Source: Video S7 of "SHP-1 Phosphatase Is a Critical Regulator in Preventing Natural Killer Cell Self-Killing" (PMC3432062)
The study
SHP-1 is recruited by inhibitory receptors on NK cells. The authors use lentiviral vectors carrying an shRNA to lower SHP-1 in mature NK cells isolated from the spleens of C57BL/6NCrl mice and grown in IL-2, then test cell function, proliferation and viability in culture.

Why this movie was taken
It is a mixing experiment. Unlabelled, puromycin-selected SHP-1 knockdown NK cells are mixed 1:1 with normal NK cells labelled with the cytoplasmic dye CMFDA (green). The medium contains IL-2 and 7AAD, a nuclear dye that enters dying cells and makes them red. In this assay, killing of a labelled cell is read as loss of green and gain of red. Single panel: cells seen in transmitted light with colour overlaid, 10X objective, 37°C. The methods give one image every 25 s for up to 5 h; the printed clock (h:min:s) runs from 0 to about 4 h 59 min, so the 293 frames average about 1 min apart. No scale bar.

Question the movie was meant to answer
How do the unlabelled and green cells interact with their own kind and with each other, and which cells, if any, die?

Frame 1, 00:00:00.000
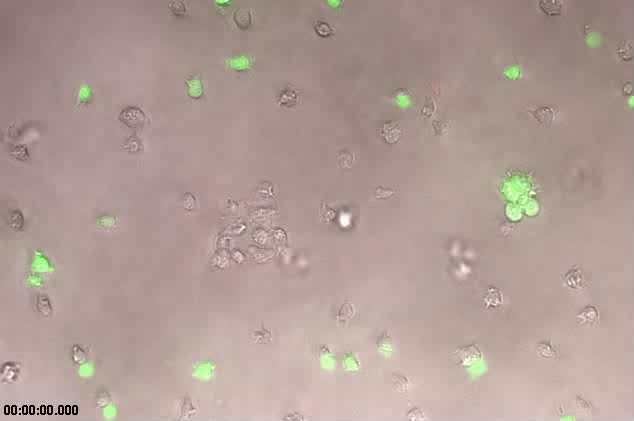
These are IL-2-grown mouse NK cells, killers that probe neighbours by touch. A contact that delivers enough activating signal makes an NK cell polarise its perforin and granzyme granules toward the target. Inhibitory receptors that bind self-MHC normally restrain this by recruiting phosphatases such as SHP-1 to the contact, where they dampen activating signals. The mix asks whether NK cells short of SHP-1 still tolerate other NK cells. If restraint fails, knockdown cells might attack CMFDA-labelled normal cells, each other, or both. A labelled victim should leak CMFDA and take up 7AAD as its membrane fails; an unlabelled one can only gain 7AAD.

At the start both populations look largely intact. Most cells sit apart, many with irregular, spiky outlines that suggest active, probing membranes. Contacts already exist within each kind: about a dozen unlabelled cells form a loose group, and several CMFDA-bright cells form a tight clump, spiky on one side with smooth, rounded cells on the other. Some labelled cells seem to touch unlabelled ones, but the dye signal often sits beside a cell outline, so a few pairs may be a single cell with misaligned channels. CMFDA is well retained and no cell shows clear 7AAD uptake, so killing is not yet evident. Clustering alone could be ordinary adhesion between IL-2-activated cells.

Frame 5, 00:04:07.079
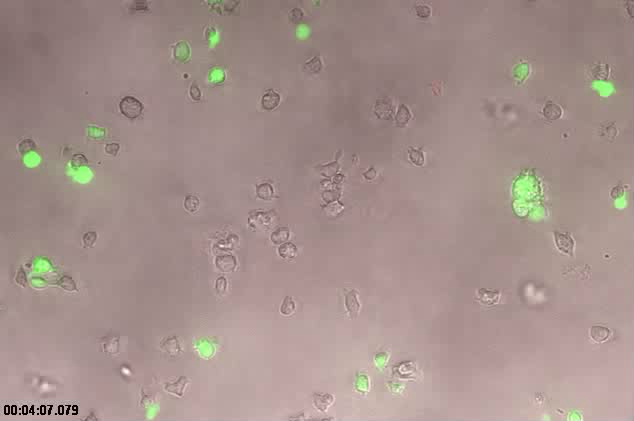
The NK cells are sorting brief encounters from lasting contacts, and none is clearly dying yet. The loose unlabelled group breaks into smaller clusters, and another gathers beside it; a labelled cell appears at that cluster and is gone a minute later. By contrast, the tight CMFDA-bright clump and the smaller labelled pair hold their places, probably through integrin adhesion. Unlabelled cells come up to that pair. At least one seems to stay for about two minutes and now tapers toward a labelled partner through thin strands, as if tethered or probing, yet both labelled cells keep their dye.

Many free cells shift too far between images to follow, so some of this mixing may be passive drift. The dye sits beside the outline mainly in such mobile cells but matches it in anchored ones, so most offset "pairs" noted earlier are probably single cells that moved between exposures. Intact cells this early do not rule out attack, since membrane failure can lag behind granule release.

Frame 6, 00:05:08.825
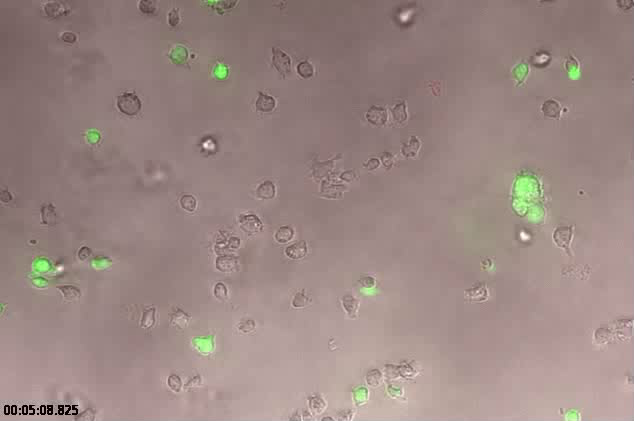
The NK cells keep exchanging partners, and contact between the two kinds still carries no visible cost. Beside the anchored CMFDA-bright pair, one unlabelled neighbour has gone, while the tapered one remains close but no longer shows clear strands to its partner. That looks more like probing and partial release than a committed killing contact. Both labelled cells keep their dye.

A new mixed group is forming elsewhere: several unlabelled cells now sit together against two labelled cells, both still dye-filled. The central unlabelled cluster has loosened from a compact stack into broader, overlapping cells, suggesting that its members are spreading or crawling over one another. The large labelled clump holds, so adhesion within a kind can also be stable.

One small, ragged body is faintly 7AAD-positive in both frames and lies apart from other cells. It is probably a dead cell or remnant, not a kill made during this minute.

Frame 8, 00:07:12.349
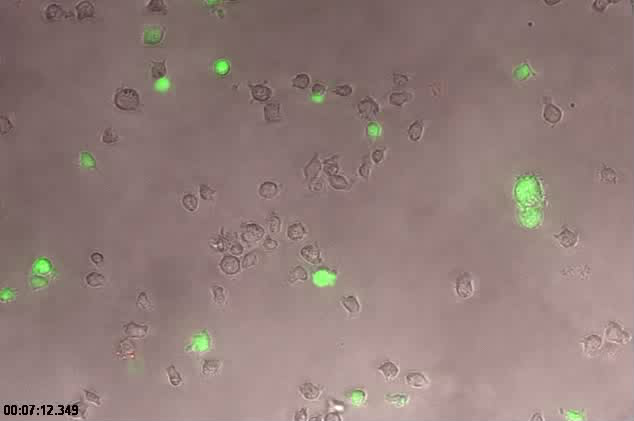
The NK cells are still mostly probing and letting go, including across the two populations. The mixed group that seemed to be forming has come apart within about two minutes: its unlabelled members have thinned out and separated, and both labelled partners still hold CMFDA. The tapered unlabelled cell has also left the anchored labelled pair, which remains dye-filled. That supports probing and release over a committed attack, though two minutes is too short to rule out delayed damage.

Unlabelled cells still associate with each other. The central cluster has opened into distinct, elongated cells, while its neighbour has become a broader, looser group. The large labelled clump persists but its lower cells have shifted, so adhesion does not stop them from rearranging.

One unlabelled cell now has faint 7AAD specks at its edge. They were absent a minute earlier and do not fill a nucleus, so they could be attached or passing debris; this is not yet a death.

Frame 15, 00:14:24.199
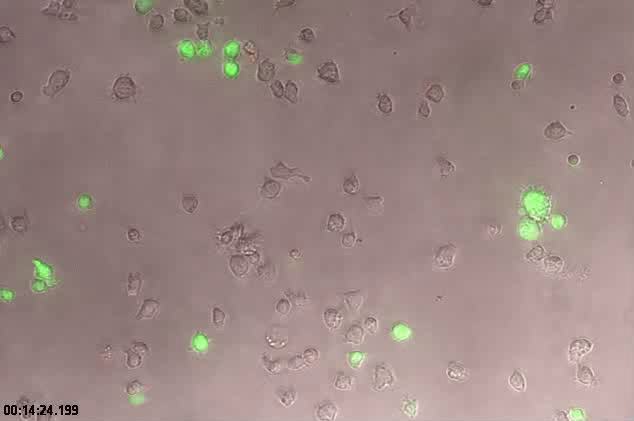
The NK cells are now holding some contacts while letting most go. The central unlabelled cluster disperses within about two minutes, leaving an elongated cell that later touches a rounder neighbour and stays beside it for at least two minutes. The other unlabelled cluster instead tightens into a ragged, persistent knot with overlapping, spiky edges. That is stronger adhesion than probing, but could be activation, attack or simple aggregation; its cells show no clear 7AAD uptake.

CMFDA-labelled cells also gather: one joins the large clump and remains for about two minutes, and others come together in pairs. In the anchored pair, one cell changes from round to irregular and extended while keeping its dye, so it is probably spreading, not dying. Labelled cells that briefly approach unlabelled ones leave still bright.

The 7AAD specks noted earlier vanished within a minute, supporting passing debris. Small 7AAD-positive bodies still drift through, and one unlabelled cell now overlaps the old ragged remnant, so its faint edge signal need not be its own. No kill is traceable.

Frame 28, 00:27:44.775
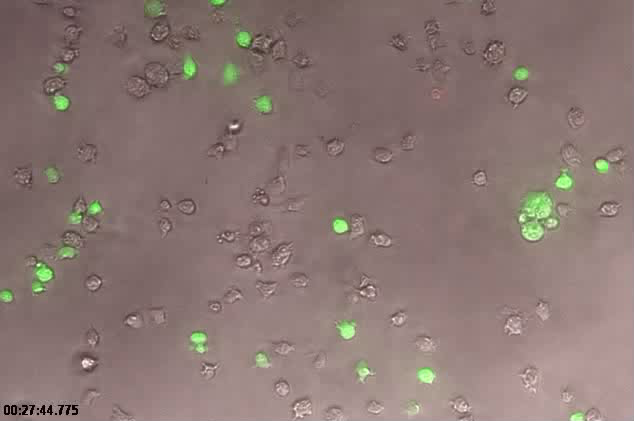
The NK cells now make longer contacts, including across the two populations, yet these still do not lead to visible killing. A rounded CMFDA-labelled cell stays beside an unlabelled neighbour for about four minutes and keeps its dye without taking up 7AAD. Near the anchored labelled pair, cells of both kinds gather into a loose mixed chain. In another mixed group, labelled cells part from their unlabelled neighbours and remain bright. Inhibitory signals may be restraining attack, but delayed damage remains possible.

The tight unlabelled knot stretches and recompacts for roughly nine minutes, then loosens into distinct, 7AAD-negative cells. That favours reversible adhesion over killing. The large labelled clump keeps its core while smaller labelled cells come and go; its sharper, patchier dye coincides with a focus shift, so it need not mean leakage.

The cell overlapping the ragged 7AAD-positive remnant has moved off, leaving a small 7AAD-positive body there, so its edge signal was probably not its own.

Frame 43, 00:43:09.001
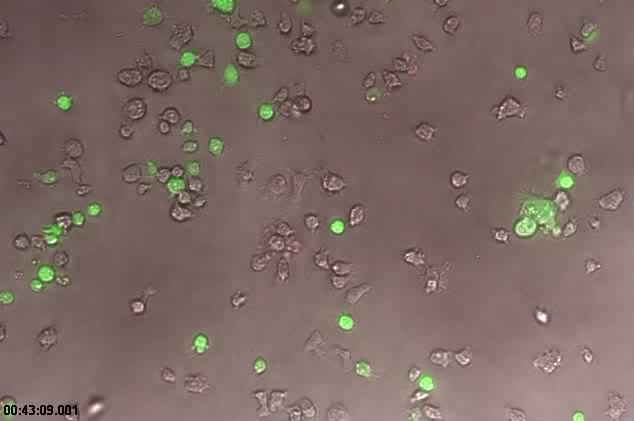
The NK cells are building a larger mixed aggregate, and 7AAD-positive material has become fixed among unlabelled cells. Two CMFDA-labelled cells settle in a nearly open area, unlabelled cells gather around them within about three minutes, and by the end a bright labelled cell sits tightly ringed by unlabelled ones, with dimmer labelled cells nearby. Sustained contact on several sides could be activating synapses or adhesion; no member clearly takes up 7AAD, and the central cell keeps its dye.

The central unlabelled group gains 7AAD-positive material at about 34 min, and it stays for nine minutes as the cells draw into a rosette, unlike the earlier passing specks. Ragged 7AAD-positive bodies pass beside the group in the two minutes before, so captured debris is the likelier reading. A dying member, possibly attacked by its own kind, is not excluded.

Elsewhere, a few dim CMFDA cells carry 7AAD spots, as expected of failing membranes, but none is traceable to an attack. The large labelled clump flattens and its cells become less distinct, yet it remains dye-filled, so spreading is likelier than lysis.

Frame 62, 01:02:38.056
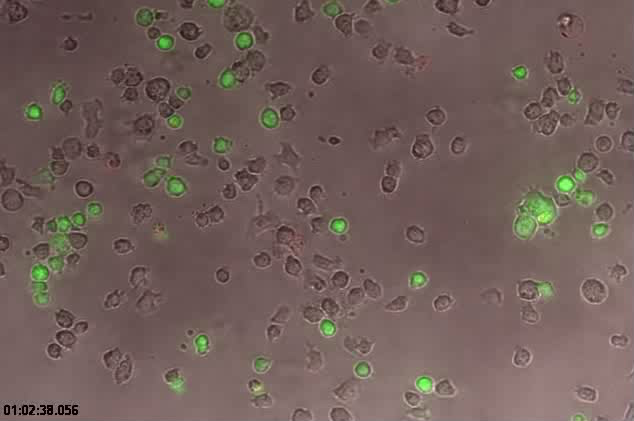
The NK cells have released the most suspicious mixed contact without a visible kill. The unlabelled cells ringing the bright CMFDA-labelled cell loosen within about three minutes and disperse over the next several, while that cell appears to stay in place, dye-filled and 7AAD-negative. This weakens the case that encirclement meant attack, though it cannot exclude sublethal damage. The labelled chain and large labelled clump also survive, with other labelled cells gathering beside the clump.

The 7AAD-positive material in the central rosette persists throughout while its neighbours rearrange, so it is probably an anchored dead cell or remnant. A large, rounded unlabelled cell containing 7AAD appears only in the last minute, in a place that was empty before. It has therefore drifted in already dead, and neither its death nor any attacker was seen. A small body carrying both dyes may be a labelled cell's remnant. The darker, smoother outlines that appear at about 57 min follow a focus change and are not evidence of mass rounding.

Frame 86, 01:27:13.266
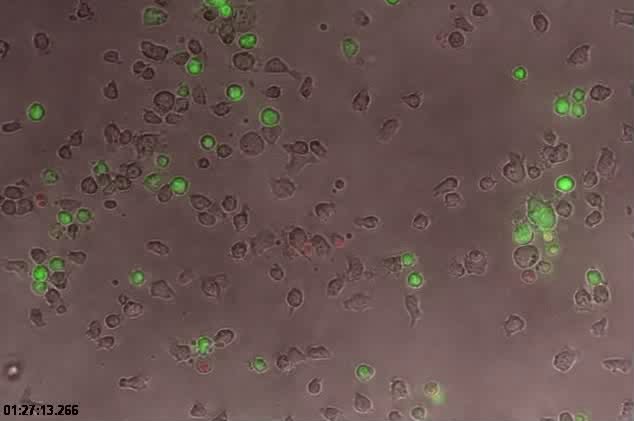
The NK cells are still tolerating most contacts across the two populations, while deaths accumulate slowly without a traceable killer. One anchored CMFDA-labelled cell has a large unlabelled cell against it, and is later joined by a second labelled cell. This cluster lasts at least several minutes, then separates, and the anchored cell remains bright and 7AAD-negative. The nearby labelled pair also survives. The labelled chain loosens into smaller groups, mostly still dye-filled.

A few more cells or remnants carry 7AAD. Small bodies with both dyes now lie beside the large labelled clump, and another labelled body elsewhere has taken up 7AAD, so some normal cells have probably died. A rounded, unlabelled 7AAD-positive cell also lies beside an intact labelled cell late on; it could have died there or drifted in. The clump's core remains dye-filled despite a large unlabelled cell settling against it.

The central 7AAD-positive material persists as its neighbours change, supporting an anchored remnant rather than repeated kills. Background death in culture could explain these scattered losses as well as NK attack.

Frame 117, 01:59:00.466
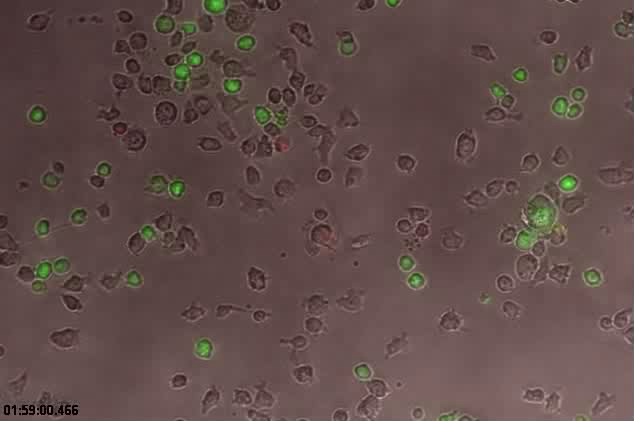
The NK cells continue to leave most cross-population contacts intact, and half an hour of follow-up argues against delayed lysis in several labelled cells. The anchored CMFDA-labelled cell previously pressed by unlabelled neighbours is still dye-filled and 7AAD-negative, although unlabelled cells now touch it again. The anchored pair has also gained and lost unlabelled neighbours without dying. A thin strand runs between two other labelled cells, probably a membrane tether; NK cells elsewhere form such tethers as they separate.

In the large clump, one big labelled cell is rounder with granular dye. Its membrane probably still holds, but dye compartmentalisation or early stress is possible. A different labelled cell has broken, patchy dye, suggesting blebbing or fragmentation. It is already patchy when it first appears among unlabelled cells at about 1 h 53 min, and is carried with them to the anchored cell within about six minutes, so its injury happened out of sight.

A large cell stays against the central 7AAD-positive material for about twenty minutes. The signal is ragged and mostly at its edge, favouring adhesion to a remnant, perhaps uptake, over its own death. A 7AAD-positive body reaches the same mixed group over the last three minutes, so it too died elsewhere.

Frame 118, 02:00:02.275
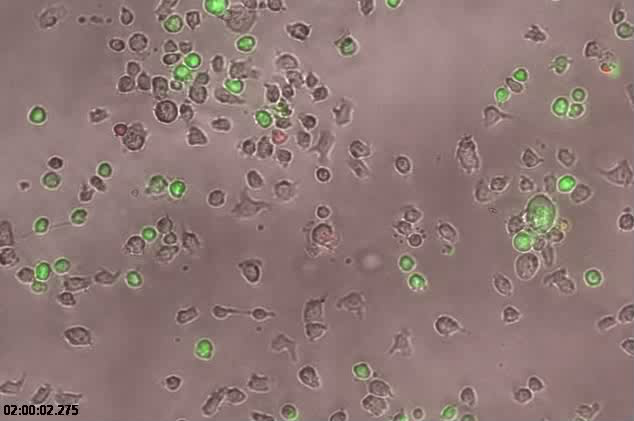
The NK cells continue to probe and tether, with no kill traceable in this minute. An unlabelled cell shifts from beside one CMFDA-labelled cell to sit between that cell and another, and both stay dye-filled. The labelled pair's thin strand persists. Elsewhere, two unlabelled cells are now joined by a straight bridge where one had only extended a process toward its neighbour. This favours a membrane tether, though late division is possible.

The fragmented labelled cell stays wedged among unlabelled cells, its dye still broken into patches, while the intact labelled cell beside it remains bright. The 7AAD-positive body below stays with this group. Both arrived already damaged, so this crowd favours living cells gathering on corpses over killing on the spot.

A body carrying both dyes now lies beside an unlabelled cell. It was absent a minute ago, so it probably drifted in already dead. The whole field brightens abruptly between these two frames, so the smoother-looking dye in the large labelled cell says nothing about its health.

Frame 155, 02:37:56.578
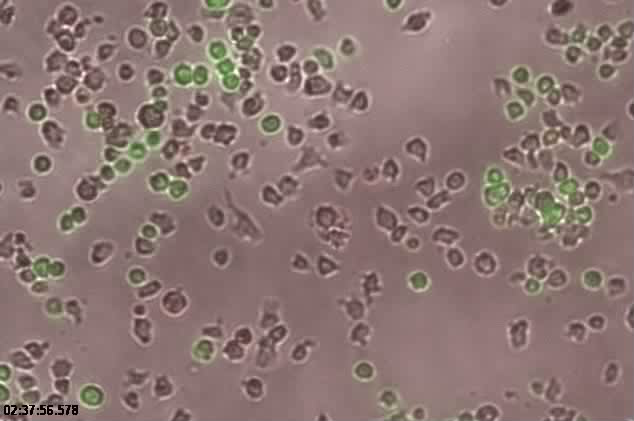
The NK cells are aggregating into larger mixed crowds, and the long-lived CMFDA-bright clump rearranges without clear loss of its cells. Its largest labelled cell elongates and within about ten minutes narrows into a paler, smooth lobe and a brighter body. The two stay pressed together to the end, as two overlapping cells or one cell with a large swelling would. At about 2 h 20 min another large labelled cell pulls off the core, round and dye-filled, and unlabelled cells and granular bodies fill the gap. A small body carrying both dyes slides along the clump's edge, so it is probably captured debris. The dimmer dye at the end follows a focus shift and is not lysis.

Other labelled cells also argue against indiscriminate killing. The anchored pair outlasts unlabelled neighbours and passing 7AAD-positive debris, and the intact cell beside the fragmented one survives after that group disperses. More unlabelled cells take up 7AAD, including one briefly against a labelled cell that stays bright.

The strand-linked labelled cells draw together over several minutes as the strand shortens, and end up touching. The unlabelled bridge shortens too, bringing its cells together within about two minutes before they part again, which suits an elastic tether better than a completed division. The central remnant persists, now a beaded mass against its large neighbour, consistent with apoptotic fragments.

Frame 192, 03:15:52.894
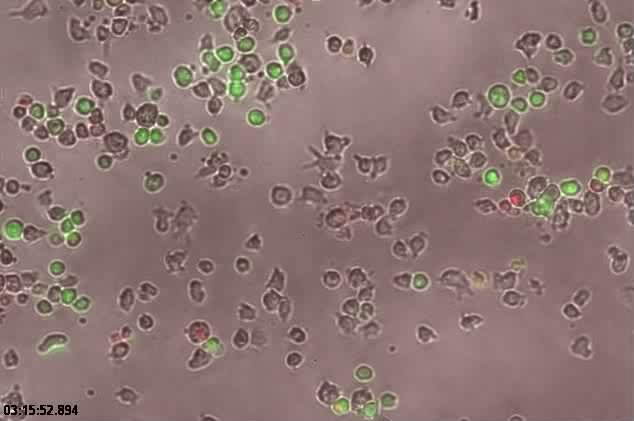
Death is now spreading through the mixed crowds, and 7AAD-positive bodies without CMFDA still outnumber those carrying both dyes. Near the anchored labelled pair, two or three unlabelled cells take up 7AAD beside a CMFDA-bright cell that keeps its dye for about 25 minutes. The large unlabelled cell that was faintly 7AAD-positive has filled further and rests against an intact labelled cell. This bias fits knockdown cells killing each other or dying unaided. However, a labelled victim that leaked all its CMFDA would look the same, and no attacker is traceable.

Normal cells are not fully spared: bodies carrying both dyes are becoming more frequent after 3 h, many of them arriving already dead. Yet the anchored pair survives.

The large labelled cell that had pulled off the clump, already round and dye-filled, now moves away from it over roughly 25 minutes, so leaving that crowd cost it nothing visible. Two 7AAD-positive cells appear apart from the core at about 2 h 59 min, travel together toward it, and by the end a strongly positive pair abuts the still-bright core, so these deaths were probably carried in. The central remnant strings out into beads, as apoptotic debris pulled by neighbours might.

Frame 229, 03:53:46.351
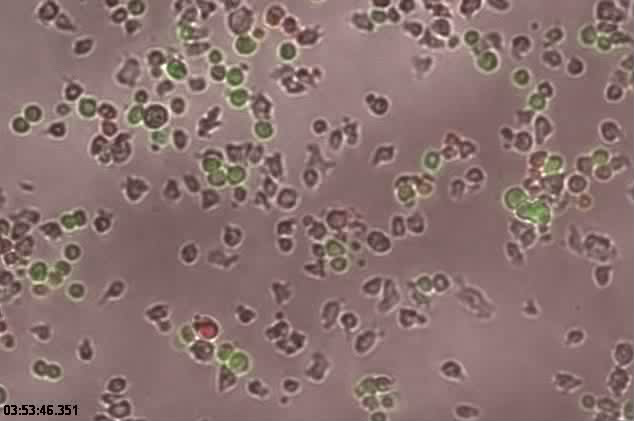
A mixed contact now gives the clearest loss of dye from a normal cell. Beside the large clump, a bright CMFDA-labelled cell spends about ten minutes near or touching 7AAD-positive corpses without losing signal, then presses against unlabelled cells at about 03:28. Over the next quarter of an hour its CMFDA falls by about half and its outline is lost, while dye-filled cells nearby stay steady. Leakage through a perforin-damaged membrane would fit. However, 7AAD does not appear, and a cell lifting out of the focal plane would also dim, so neither lysis nor an attacker is established.

Elsewhere, two labelled cells press against a large, granular unlabelled cell for over 30 minutes. One becomes larger and paler, but its total dye hardly changes until a focus shift dims every cell, so it has probably flattened rather than leaked. Its partner remains distinct.

Next to them, two unlabelled cells stay 7AAD-positive throughout, probably as corpses held by adhesion, and the labelled cell touching them stays intact. Bodies carrying both dyes number about six at a time, against about two before 3 h, so labelled cells are contributing more to the deaths. The large labelled cell that had left the clump rejoins it, its bright core persists despite 7AAD-positive neighbours, and labelled cells now also gather at the central remnant.

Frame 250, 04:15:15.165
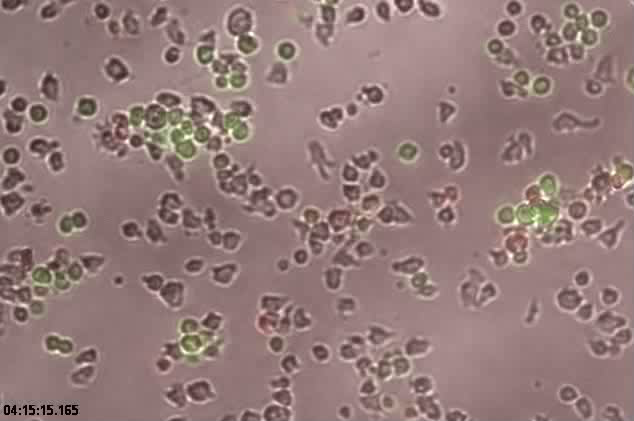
The NK cells are gathering into denser mixed crowds, and the labelled cells under closest contact still show no kill. The pale cell beside the large granular unlabelled cell keeps faint CMFDA for about 18 minutes without visible 7AAD, then is lost among arriving labelled cells. That suits a flattened or poorly focused living cell better than one lysed by perforin. Its partner stays dye-filled.

Contact with dead cells also leaves neighbours intact. The two 7AAD-positive corpses move from one labelled cell to that partner; the first is now alone and dye-filled, and the partner also keeps its dye. The large 7AAD-positive cell parts from its labelled neighbours, which survive, so a corpse's position does not identify its killer.

In the clump, the large labelled cell that has rejoined lines up beside the persisting pale-and-bright core as a separate, rounded, dye-filled cell. The clump is therefore trading members by adhesion, not breaking up. A 7AAD-positive cell now beneath it lay well below three minutes earlier, so it came in already dead. The 7AAD-positive central remnant still anchors a crowd, now including bodies that carry both dyes, consistent with NK cells adhering to corpses as well as each other.

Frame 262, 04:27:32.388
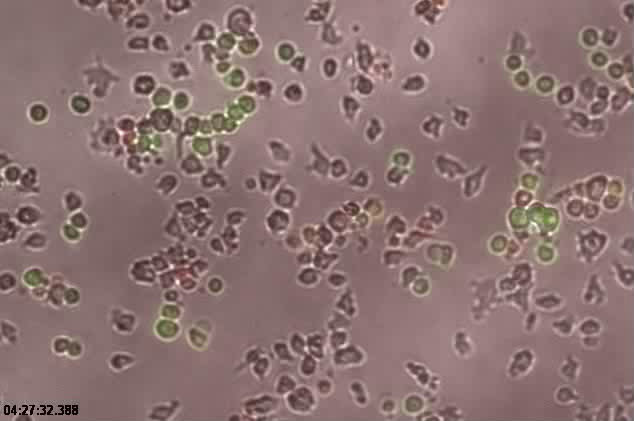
The NK cells continue to detach from most crowds alive, but one labelled cell now looks damaged. Labelled cells near the large granular unlabelled cell draw out into a chain, nearly all still dye-filled. A labelled cell against the two 7AAD-positive corpses, possibly the partner followed earlier, is still a compact body at about 04:25; two minutes later its dye is in bright, broken patches among small bodies. That could be blebbing, as in a granzyme-driven death, but it is 7AAD-negative, and overlapping debris could look similar.

A labelled cell ringed by unlabelled neighbours lower in the field loses most of them within about six minutes and stays bright. The anchored pair and the clump's core also survive.

Another 7AAD-positive corpse shifts steadily among its unlabelled neighbours and ends inside a tight unlabelled crowd. This supports crowding onto, or dragging of, an existing corpse, so such crowds need not mark where the death occurred.

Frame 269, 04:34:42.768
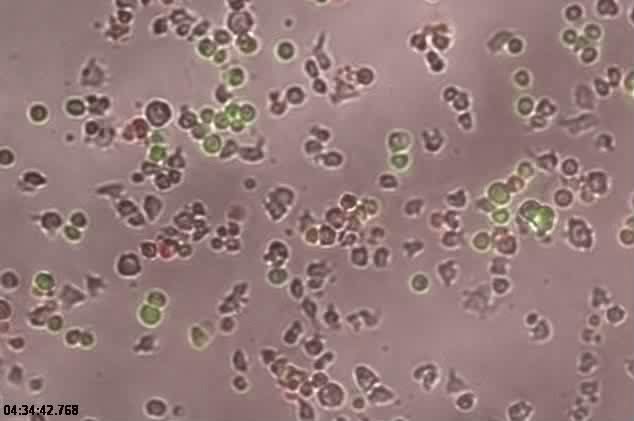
The NK cells are condensing some crowds and releasing others, with the labelled cells mostly surviving. The CMFDA-labelled chain draws into a compact cluster of rounded, dye-filled cells over about five minutes, probably through adhesion. The large granular unlabelled cell is left standing alone, so its long contacts with labelled cells did not end in a visible kill.

The patchy labelled cell beside the two corpses now looks wrong as a blebbing cell: within two to three minutes the dye there resolves into compact bodies, and it lasts as the 7AAD-positive material moves away. Overlapping cells are a likelier explanation.

The unlabelled crowd around the lower 7AAD-positive corpse also loosens, leaving that corpse with only a few neighbours, so holding a corpse is reversible. The large clump sheds its big labelled cell, probably the one that had left and rejoined earlier. It stays round and bright, so repeated contact with this mixed crowd has not visibly harmed it.

In the crowd at the bottom, a body apparently carrying both dyes becomes more visible among unlabelled cells. 7AAD-positive material was already nearby, so it was probably carried in, not killed there.

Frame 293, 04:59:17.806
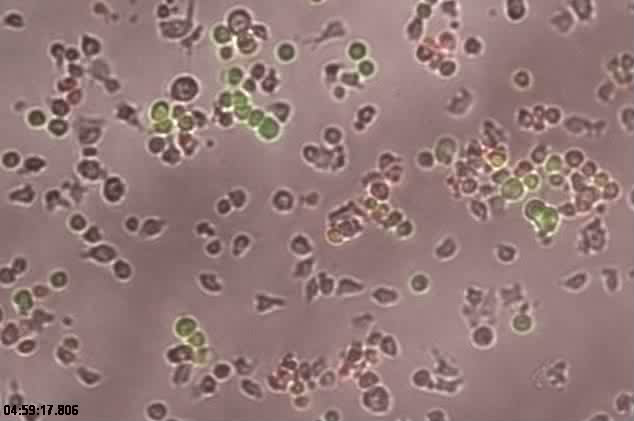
By the end, the NK cells have concentrated living and dead cells in a few large crowds, and I still cannot trace a kill. The unlabelled crowd and neighbouring cells merge around the large clump over roughly 12 minutes, bringing 7AAD-positive bodies against CMFDA-positive cells that mostly keep their dye. The lower 7AAD-positive corpse travels steadily into the bottom crowd, so the extra 7AAD there is at least partly imported.

The large granular cell is no longer alone: labelled cells gather beside it again, as the neighbouring corpses move away and separate into smaller bodies. Some labelled cells there show a mixed signal, as early 7AAD entry or overlapping debris would, yet they stay round and dye-filled.

Overall, many followed labelled cells survive their contacts, but normal cells are not clearly spared. In the last half hour roughly a dozen bodies at a time carry both dyes, at least as many as carry 7AAD alone, and they are common around the large clump and central remnant. Weak, unfocused dye makes single calls unsure, and some are overlaps. Both populations are therefore dying; whether by attack on normal cells, killing among knockdown cells, or unaided death would need single-cell tracking and a mix without knockdown.

